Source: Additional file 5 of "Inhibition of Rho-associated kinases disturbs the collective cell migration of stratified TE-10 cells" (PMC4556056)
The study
The authors grow TE-10 cells, a line from a human esophageal squamous cell carcinoma, at high density in silicone stencils on glass so that they pile up into a multilayered sheet. They scrape away about half of the sheet with a slide glass, film the remaining cells, and test what ROCK inhibitors and siRNAs against ROCKs or RhoA do.

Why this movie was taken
It is a control, treated with vehicle only, for comparison with inhibitor-treated sheets. Single panel, fluorescence only. Green is H2B-GFP, a histone label that marks nuclei and chromatin; cell bodies and borders are not labelled. The methods give time-lapse imaging every 15 or 30 min for 48 h, starting 24 h after wounding; about 98 distinct frames would fit 30 min, but this is not stated for this file. No clock or scale bar is visible in the supplied frames. The paper does not say which inhibitor's vehicle was used.

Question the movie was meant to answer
How do cells at the wound edge and further back in the sheet behave over time without inhibitor?

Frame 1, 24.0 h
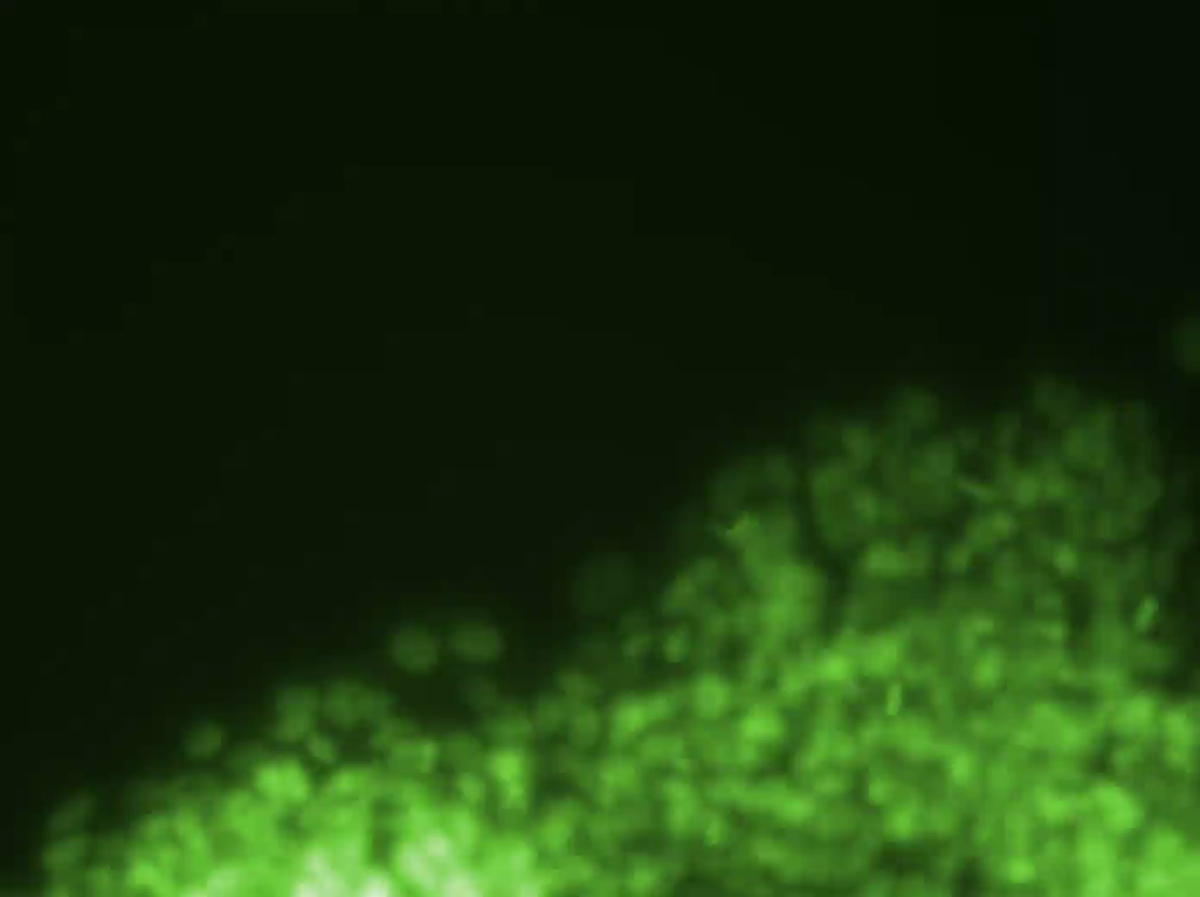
The system is a piled-up sheet of esophageal carcinoma cells with a free edge opened by scraping 24 h earlier. Epithelial cells facing such a space generally extend actin-driven lamellipodia and pull on the glass, while cadherin junctions carry tension to the cells behind. RhoA activates ROCK, which raises myosin II activity and so controls rear retraction, junctional tension and how tightly the edge is held together. Blocking ROCK elsewhere in the study tests that control; this vehicle-only sheet shows how the cells behave with the pathway intact.

H2B-GFP reports only nuclei, so protrusions and junctions must be inferred. The sheet already has an uneven front: a broad, crowded lobe of nuclei extends into the cell-free area, with a less advanced margin beside it. This could reflect collective advance since wounding or an irregular scrape; one frame cannot decide. Nuclei at the margin are dim and individually resolved, a few standing slightly apart, whereas those further back overlap in a bright mass. That gradient fits a thin edge grading into stacked layers, although reporter level and focus also affect brightness. A few short, bright bars within the sheet may be metaphase plates seen edge-on, or condensed dying nuclei.

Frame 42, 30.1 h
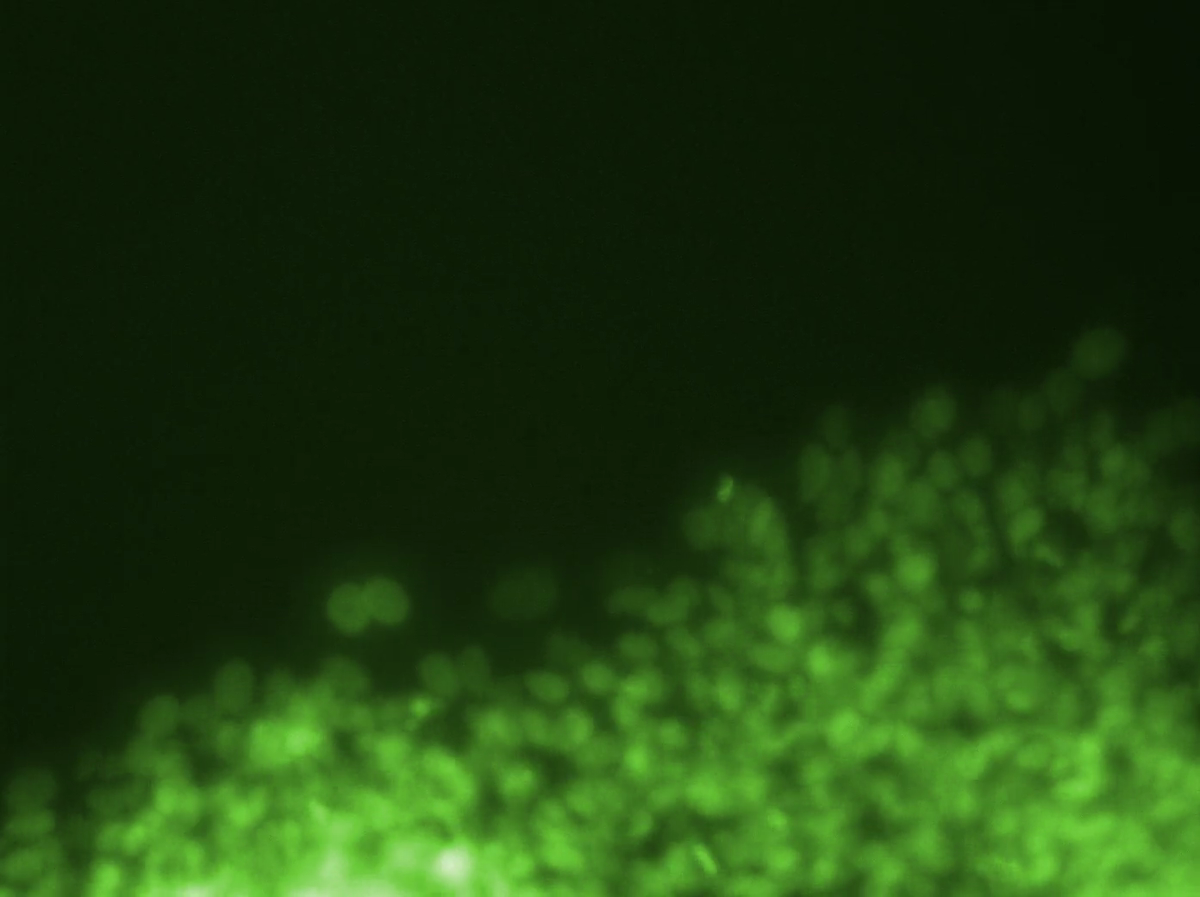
The cells at the free edge are crawling, first along the margin and then outward, while the crowded lobe gains little ground. The two outlying nuclei beside the less advanced margin draw together within about an hour and travel side by side along the margin until about 28 h. They then turn outward, and by 30 h have moved somewhat more than a nuclear diameter in each direction. The large, faint nucleus nearby drifts the same way, mostly sideways, as does a lone nucleus that comes into view beyond the lobe's tip at 28 h. The less advanced margin follows by up to about one diameter, whereas the brightest stacked region barely shifts, which argues against stage drift. These front cells are probably crawling on glass and coupled at their sides; the close pair could be two attached cells or one binucleate cell.

Cells also divide: bars come and go between frames, and close parallel pairs, one within the sheet at 28 h and one near the margin at 29 h, look like separating chromatids. This supports the earlier metaphase reading. The bright body on the lobe's flank, however, shrinks from a bar to a speck by about 26 h and then persists, too long for ordinary mitosis, so it is more likely a condensed dead nucleus carried by its neighbours.

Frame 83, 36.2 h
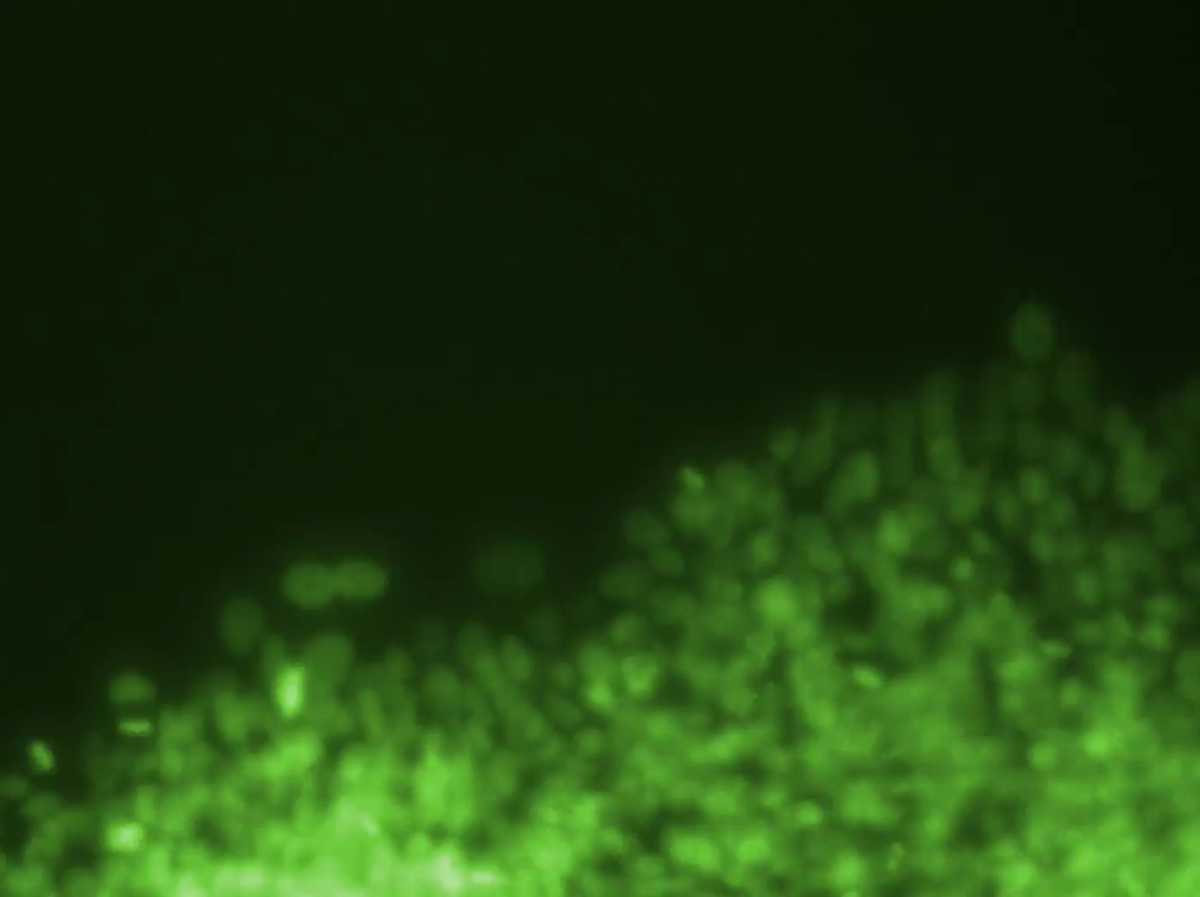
The sheet is advancing slowly as a connected front, with sideways crawling giving way to a modest outward push. Until about 32–33 h the outlying pair and the single nucleus at the lobe's tip travel the same way along the margin, while the bright stacked region stays put, so this is cell movement. Both then slow sideways, and the pair edges outward. The less advanced margin follows, one of its nuclei moving out by about a nuclear diameter after 34 h, and the lobe's flank creeps into the bay beside it. None of these cells scatters, which fits junctions holding leaders to followers, probably with ROCK-driven contractility limiting escape. The pair's spacing changes, but the nuclei never part.

Division continues: a plate within the lobe at 33 h is replaced by two separated bodies at 34 h, consistent with anaphase. New condensed chromatin near the less advanced margin at 36 h is probably mitotic too. Proliferation may therefore add cells, but these divisions alone cannot explain the nuclear displacement.

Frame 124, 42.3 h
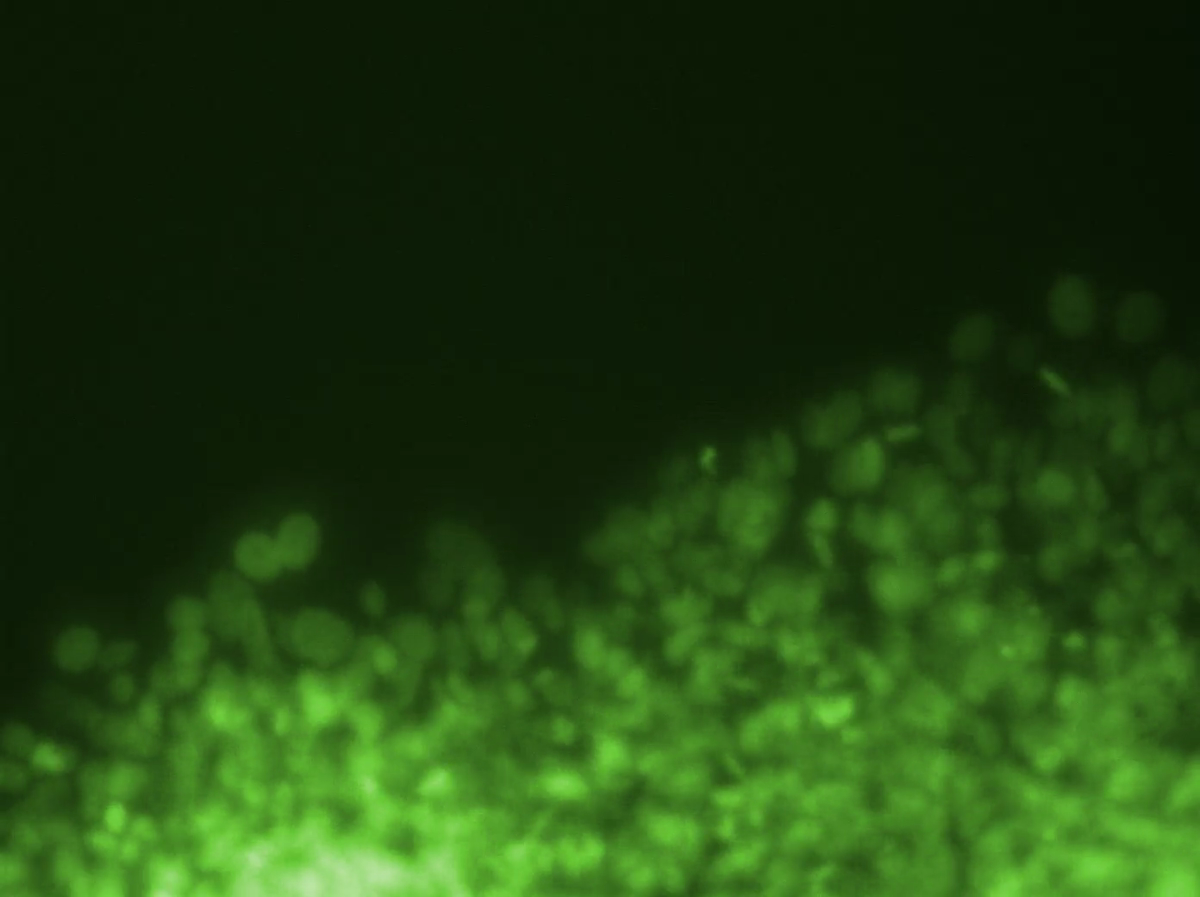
The front is advancing by fanning out. The joined pair moves about one nuclear diameter outward and about as far along the margin, and the margin around it gains a similar distance. The lobe's leading nucleus moves outward by less and drifts along the edge in the opposite direction, with another nucleus now exposed on each side of it. The earlier common direction was therefore not lasting; steering is probably local, with each cell crawling toward free space while held to its neighbours. Cells behind keep up: nuclei from the margin close on the large faint nucleus by 41–42 h. Several edge nuclei now look larger and more separate, as if their cells are flattening, though focus could contribute.

The bright chromatin near the less advanced margin stays condensed until about 37 h, then spreads into one broad mass by 38 h. The phase-contrast film of this field (Additional file 4) shows a rounded, refractile cell there that flattens by 39 h, compatible with mitotic exit, but I cannot identify daughters. A small plate further along that margin does separate into two bodies by 36.8 h. Fresh plate-like bars behind the lobe's tip at 42 h are probably metaphases. Deeper inside, a large nucleus gives way at 38 h to a long, hooked and branched chromatin band that persists to about 41 h; a slow multipolar metaphase is at least as likely as a dying nucleus.

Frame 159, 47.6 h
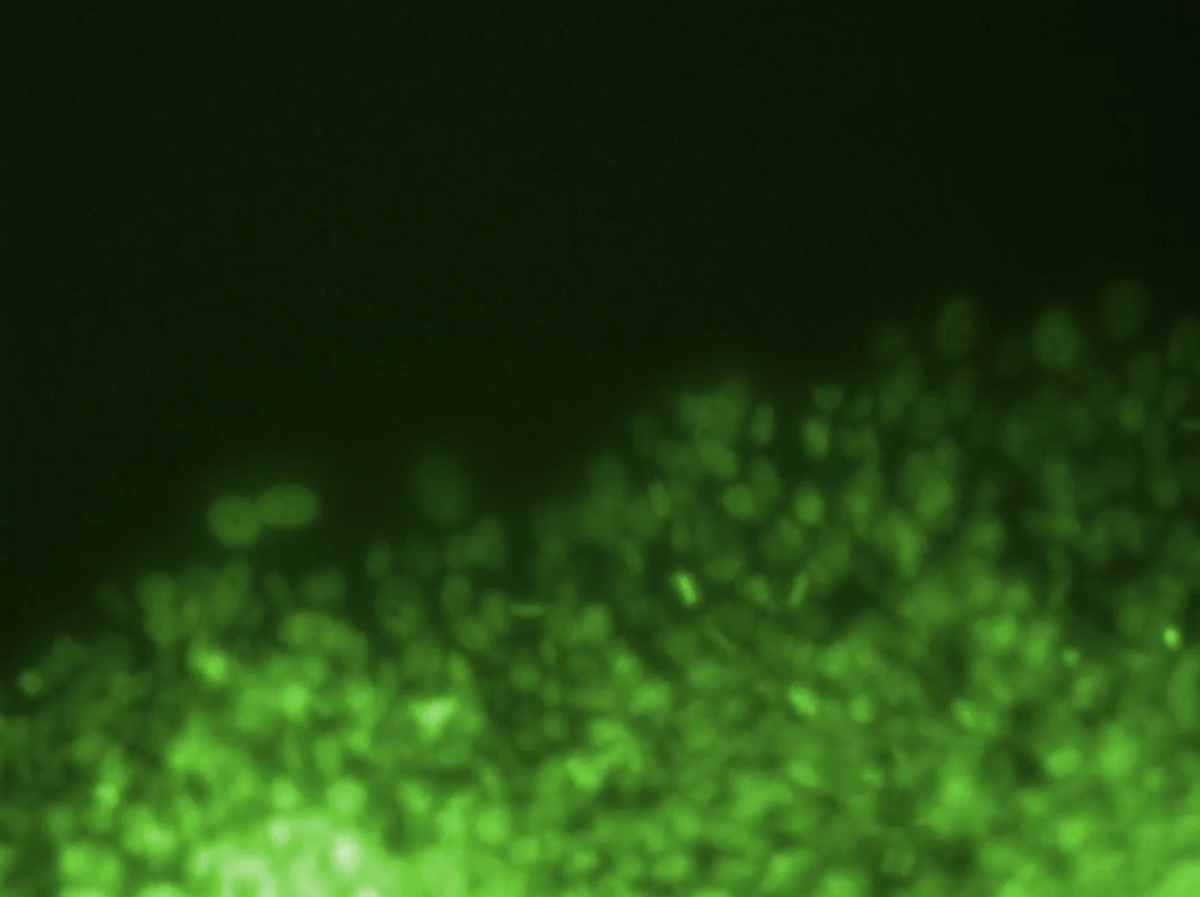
The sheet now advances mainly by filling its bay, while the lobe's tip stalls. The large faint nucleus pulls ahead of its neighbours by about a nuclear diameter, the joined pair moves outward by somewhat less, and the lobe's flank bulges forward. Meanwhile the tip's leading nucleus, still in interphase, slips back by most of a nuclear diameter, so the nuclei on either side of it now stand level or ahead. Local crawling by edge cells, restrained by junctions, probably drives this evening-out. The pair's nuclei lengthen and spread apart but still touch, so I still cannot tell two attached cells from one binucleate cell.

Just behind the pair, a large oval nucleus gives way to branched, condensed chromatin at 43 h, then about three separate bodies at 44 h. These dim and round into small nuclei, which favours a multipolar mitosis, known in carcinoma lines, over apoptotic fragmentation, though overlapping divisions remain possible. One plate behind the lobe's tip is replaced by two parallel bars by 43 h, supporting the metaphase reading.

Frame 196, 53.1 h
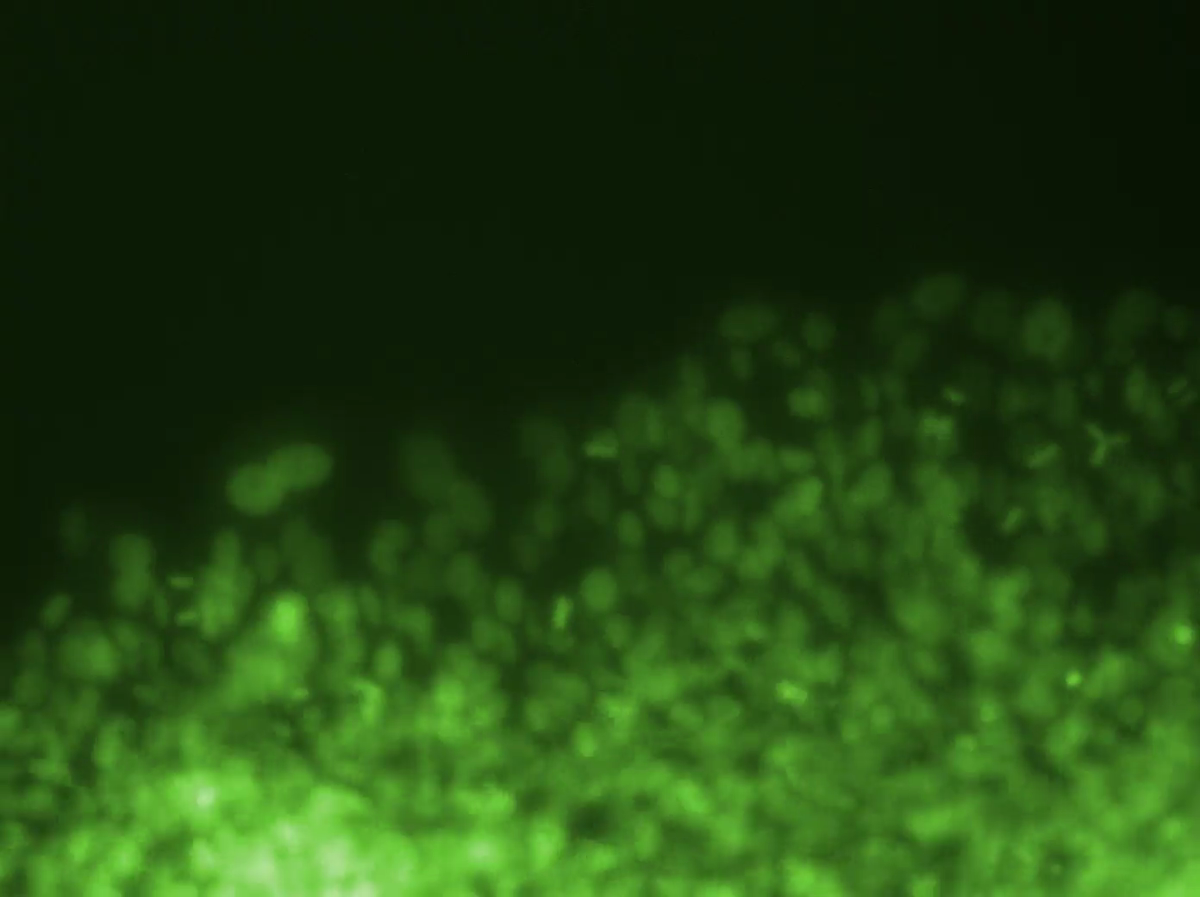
The sheet keeps advancing as a joined front, and the largest gain is now at the lobe's shoulder, where nuclei push steadily out by more than a nuclear diameter and nearly draw level with the tip. At the tip, leadership changes hands: the nucleus on the shoulder side moves out by about one diameter by 51 h, while the earlier leader, still in interphase, regains little ground. The joined pair gains just over half a diameter, rotating and overlapping without parting. The large faint nucleus moves out early, then holds while a follower closes behind it, so leaders probably wait on the cells they pull. Behind the pair, bright chromatin forms a streak and then a column. The phase-contrast film of this field (Additional file 4) shows refractile bodies at the same place, so these are probably rounded, dying or extruded cells lying on the sheet.

Division continues up to the margin, where two parallel bars at 53 h suggest anaphase. Y-shaped chromatin in the lobe condenses from one large nucleus and resembles a tripolar metaphase, strengthening the earlier multipolar reading. One bar behind the lobe, already present at 47.6 h, persists to 50 h, then rounds into a single nucleus without separated bars in view: a delayed metaphase, perhaps ending in mitotic slippage.

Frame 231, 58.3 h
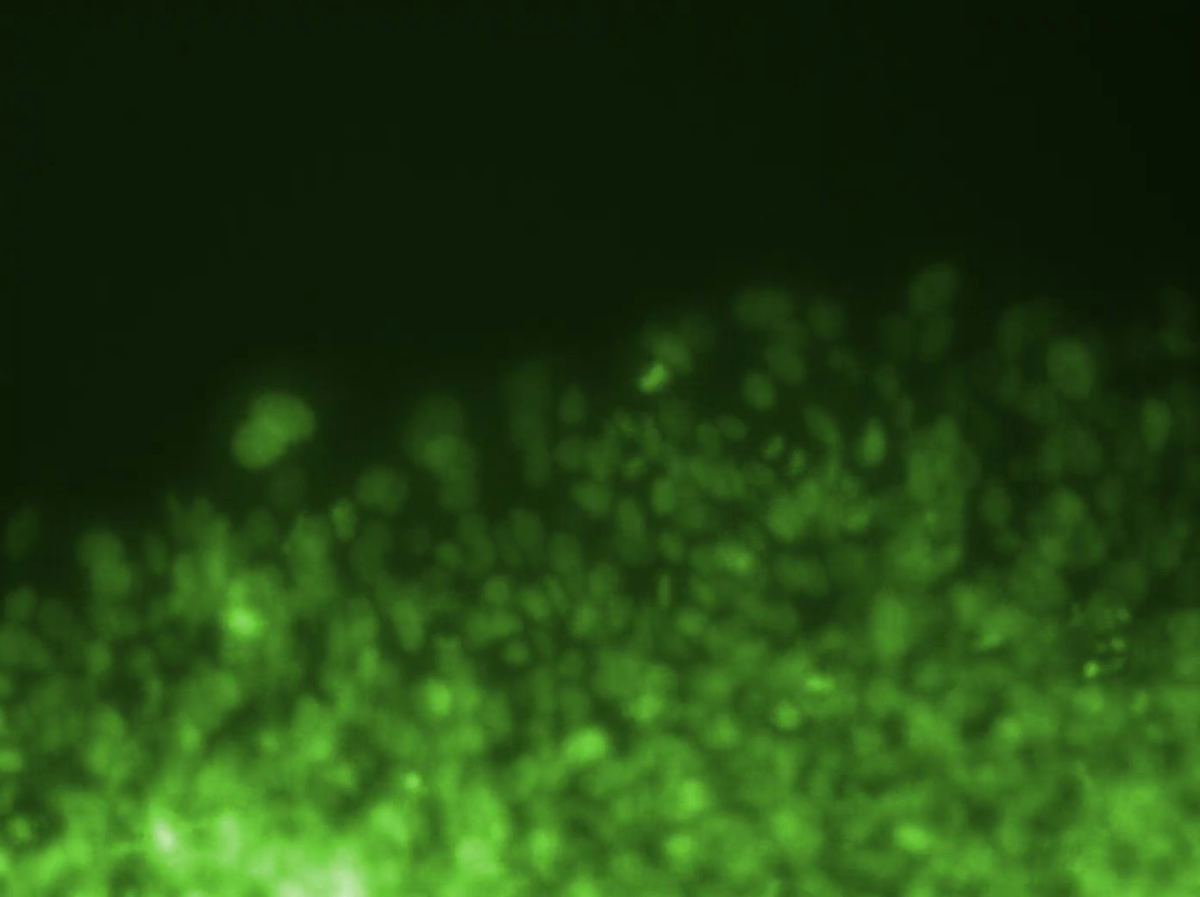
The sheet is filling its bay again while the lobe's front holds or gives ground, so the margin becomes more even. The joined pair moves steadily outward by about a nuclear diameter, as its nuclei rotate into strong overlap. The large faint nucleus advances by somewhat less with its follower still closing in. Cells behind them also move up, so the bay advances as a group. In contrast, the lobe's leading nucleus barely gains, and the cell that led before it slips steadily back by most of a diameter, perhaps pulled by junctions to crowded neighbours.

The bright column behind the pair breaks up after 55.6 h and shifts back and sideways, together with refractile bodies in the phase-contrast film, as expected of rounded cells carried on the sheet.

Divisions cluster behind the bay and in the lobe's flank: plates give way to paired bodies by 54.9 and 56.5 h, and two neighbouring flank plates separate together by 57.7 h. The Y-shaped chromatin is replaced near 54 h by a compact body and then fading, elongated ones, compatible with mitotic exit, though I cannot account for three daughters. Deep in the lobe, beside an older bright speck, a long plate at 57.2 h gives way to two bands and then scattered bodies by 58.3 h, more like an abnormal anaphase than a fragmenting nucleus.

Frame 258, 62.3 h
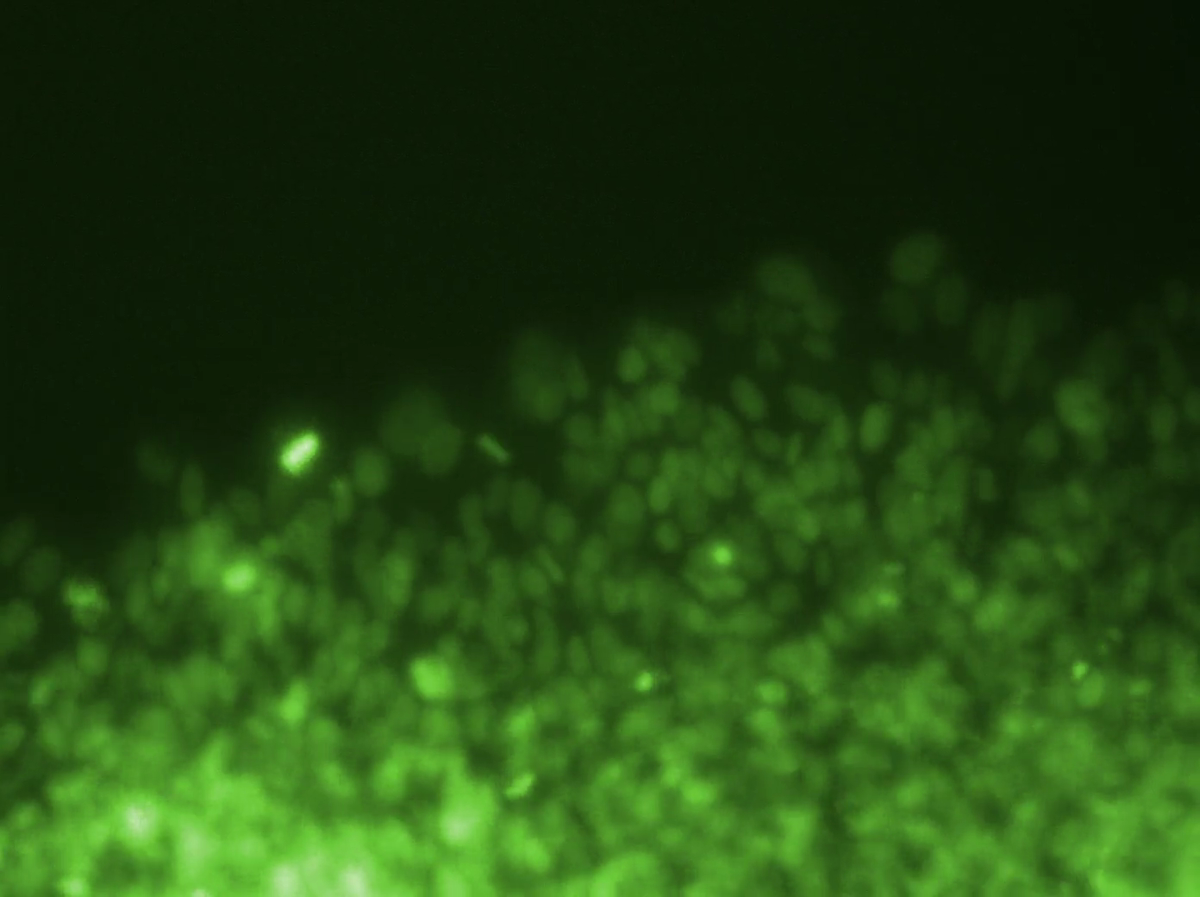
The joined pair is most likely one binucleate leader cell entering mitosis. Its two nuclei, still pale at 58.9 h, are replaced by a single bright chromatin mass at 59.6 h, as expected when nuclei sharing a cytoplasm condense together and their chromosomes mix on one spindle. The phase-contrast film of this field (Additional file 4) agrees: one outline withdraws around the chromatin from about 60 h and rounds into a single large cell by 62 h. The mass stays irregular, briefly lobed, until 61.6 h, then compacts into a thick bar by 62.3 h, suggesting slow alignment of a doubled chromosome set. No anaphase is visible. By contrast, a plate near the lobe's front at 60.4 h has split into parallel bars by 61.0 h.

The leader slips back about half a nuclear diameter as it rounds. Mitotic cells elsewhere weaken their grip on matrix and strengthen adhesion to neighbours (PMC10104879), which would explain both the slip and its staying attached. The sheet does not wait: a pale nucleus beside it moves out by about its own diameter, and the lobe's tip advances again. Deep in the lobe, the scattered bodies fade to faint remnants beside the older speck, consistent with an abnormal division, though fragmentation is not excluded.

